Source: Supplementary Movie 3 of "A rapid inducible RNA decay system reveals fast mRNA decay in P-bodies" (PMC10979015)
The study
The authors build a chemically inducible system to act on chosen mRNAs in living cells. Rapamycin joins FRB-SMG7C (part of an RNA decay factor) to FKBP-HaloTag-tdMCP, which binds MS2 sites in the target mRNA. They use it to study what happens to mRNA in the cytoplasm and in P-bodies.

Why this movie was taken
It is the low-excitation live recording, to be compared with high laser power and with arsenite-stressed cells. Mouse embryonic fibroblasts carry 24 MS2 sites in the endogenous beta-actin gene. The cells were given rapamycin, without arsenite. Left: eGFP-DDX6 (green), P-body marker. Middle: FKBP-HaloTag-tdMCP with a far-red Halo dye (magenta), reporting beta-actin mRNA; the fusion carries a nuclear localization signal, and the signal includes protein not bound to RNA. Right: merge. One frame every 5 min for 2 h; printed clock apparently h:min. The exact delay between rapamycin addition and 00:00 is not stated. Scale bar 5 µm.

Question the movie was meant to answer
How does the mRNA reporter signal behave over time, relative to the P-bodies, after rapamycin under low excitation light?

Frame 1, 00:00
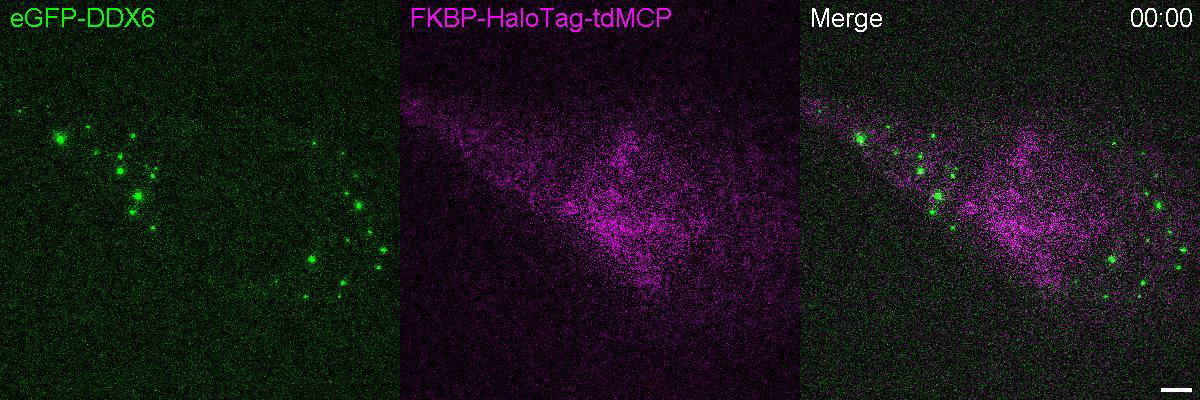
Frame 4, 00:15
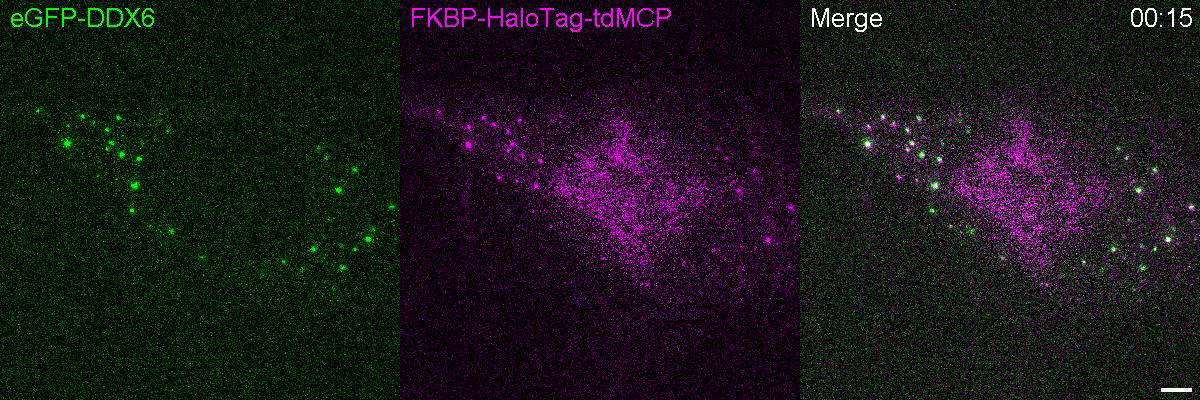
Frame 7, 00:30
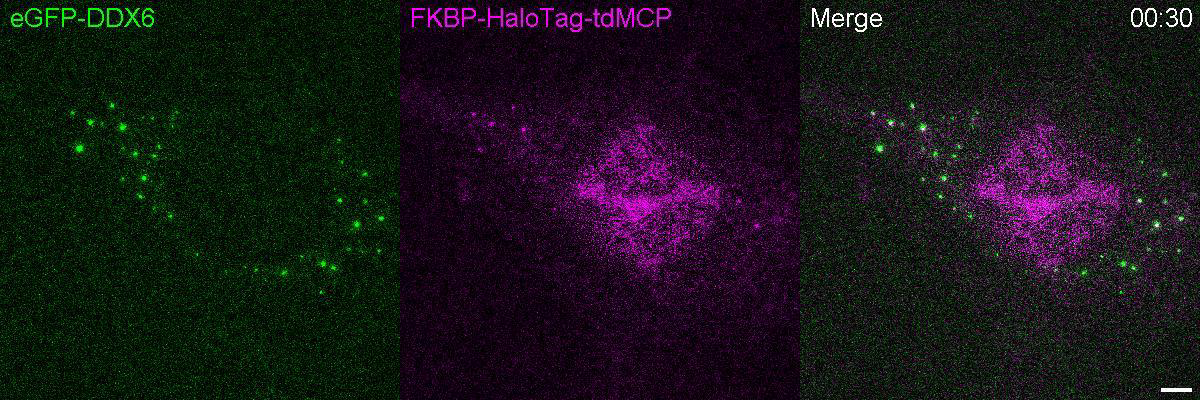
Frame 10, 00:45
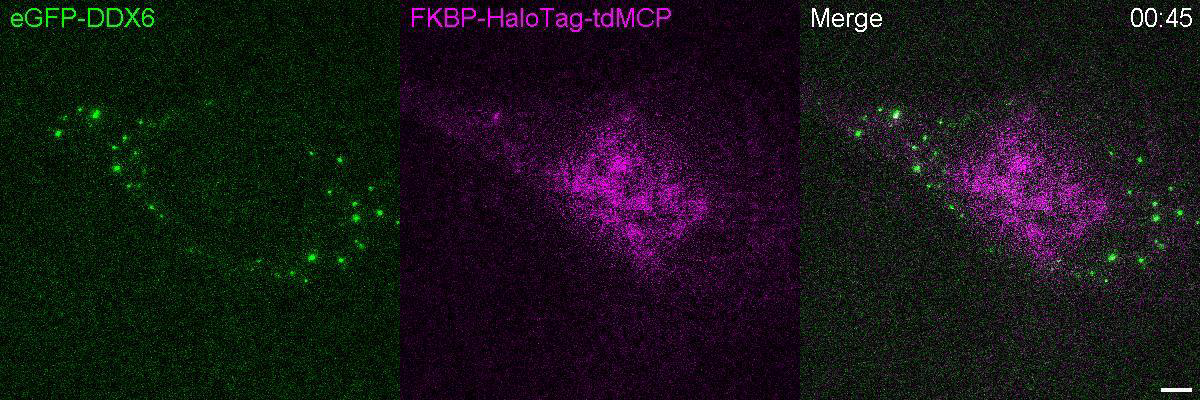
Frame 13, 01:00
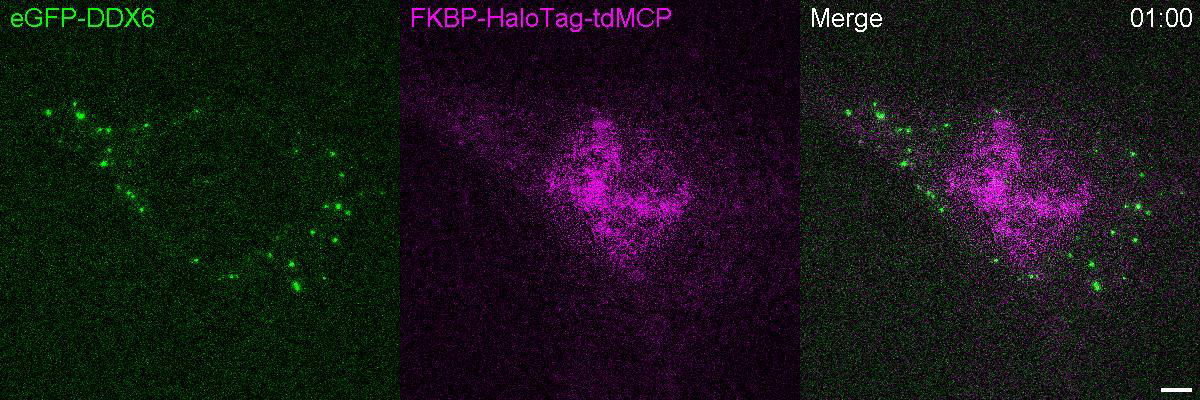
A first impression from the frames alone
One pulse of reporter loads pre-existing P-bodies and clears within about an hour, while the DDX6 condensates persist. Seen: no clear tdMCP enrichment at 00:00, foci on existing DDX6 bodies from 00:05, maximum at 00:15-00:20, sharp fall by 00:30, no distinct foci by 01:00. DDX6 bodies stay numerous. Known: SMG7C recruits the CCR4-NOT deadenylase. Inference: a finite pool of beta-actin mRNA passes through, or stalls briefly at, P-bodies and is consumed. The condensates do not depend on this cargo. A lasting rapamycin bridge carrying RNA-free tdMCP would more simply predict persistent foci.

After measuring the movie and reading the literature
Targeted mRNA briefly fills P-bodies, then vanishes
When cells are told to destroy one messenger RNA, its label crowds into small bodies already in the cell and fades within about an hour while the bodies stay; the paper itself reports this.

Tests the movie cannot supply come first. It cannot tell RNA from bare coat protein, or decay from release, and no live cell without MS2 mRNA was found in the paper. CCR4-NOT involvement is also untested. The mechanism therefore rests on the paper's fixed-cell work, not on these pixels.

What is seen is clear. In this one cell, no DDX6 body of 26 carries the reporter at 00:00; 21 of 31 do at twenty minutes, 2 of 28 at one hour and 1 of 30 at two hours. Contrast falls from its plateau with a half-time near eight minutes, on both sides of the cell. DDX6 bodies stay as numerous, and nearly as bright. Dye is not lost, and simulated late spots are recovered. About a third of bodies never pass the cut-off at the peak, and bodies cannot be followed singly at five-minute spacing, so 'pre-existing' is a statement about the population.

A second low-light cell shows the same pulse of foci, without a P-body channel: two of two. Loading occurs in all three other rapamycin movies. High light and arsenite leave 0.56 and 0.62 of the peak late, against 0.12 here; arsenite without rapamycin gives no clear loading.

The first reader's reading holds, with one narrowing. The mRNA itself pulses in P-bodies by smFISH, coding-sequence probe included, and 95% is gone by two hours. XRN1 knockdown prolongs the P-body signal and DDX6 knockdown slows decay. Models without P-body decay fail. But P-bodies hold at most about 190 of some 1,500 mRNAs, and fitted recruitment and cytoplasmic decay rates are similar, so perhaps half the pool decays outside (inference). The pool is finite because DRB is added. Some exit before decay remains possible, since the full model fits as well, and XRN1 knockdown acts on the whole cell.

One thing went against my first report: I described the nucleus as brightening. Remeasured, its integrated signal rises only 9%, because the area shrinks, and it also rises where foci persist. I withdraw it as a lead.

Nothing is new beyond the source. The abstract, the passage citing this movie and the plotted trace in Fig. 5b state it. The nearest other paper opened reached a related conclusion in fixed Drosophila embryos. The finding is real, correctly read, and is the paper's main result.

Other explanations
1. RNA-free tdMCP pulled in by the rapamycin bridge. The decisive live test, cells without MS2 mRNA, is not in the paper as far as I found and cannot be run here. Against it: foci clear while rapamycin is presumably present; smFISH agrees; SMG7C alone is not in P-bodies (Supp. Fig. 5), but that was U-2 OS cells, 14 cells, one experiment, no rapamycin. Persistent foci under light or arsenite would fit it, but smFISH shows RNA retained in P-bodies with rapamycin and stress (Supp. Fig. 9d). About 0.04.
2. Bleaching, focus or drift. Against: nuclear and total signal do not fall, DDX6 stays, more light gives longer foci, movies are maximum projections. About 0.01.
3. Release of mRNA from P-bodies, then decay outside. Against: model I fails and the no-exit model fits; XRN1 knockdown retains RNA in P-bodies, though it acts on the whole cell, as a reviewer noted. The full model fits equally well (Fig. 3f), so some exit is not excluded. About 0.2 as a substantial contributor.
4. MS2 fragments only. Against: ORF signal enters too and MBS signal clears. About 0.05.
5. Stress granules. Against: rapamycin granules lack G3BP1 (Supp. Fig. 3). About 0.01.

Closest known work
PMC10979015 (source; opened): same cell, same trace, same conclusion and several of the proposed tests; nothing of the finding is left as new. Nearest separate paper opened: PMC9882958 (passages), Drosophila embryos: unstable mRNAs associate more with P-bodies and lone 3' ends are enriched there, consistent with 5' to 3' decay. Same conclusion for some mRNAs; fixed tissue, natural mRNAs, no induced pulse, and most lone 3' ends lie in the cytosol. PMC5752201 (listing only, not opened): yeast mRNAs sent to P-bodies decay with different kinetics or are stored.

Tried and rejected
Bleaching, saturation, repeated frames: rejected. One-sided pulse: rejected. Body-to-body linking at 5 min: inconclusive. Fixed-threshold count of magenta foci in the main movie: peaks at 31 in frame 6 with a floor of 4-21, picks up noise and nuclear fringe, does not give a clean pulse, not used. Late residue on P-bodies: near noise, not claimed. Nuclear return of tdMCP: not supported after remeasurement. The Movie 2 mask used in checks was unstable for the nucleus (area falls from 2955 to about 500 px), so those nuclear values are discarded; a check's Movie 2 mask also drifts in area. Literature searches found no separate report of the induced pulse.

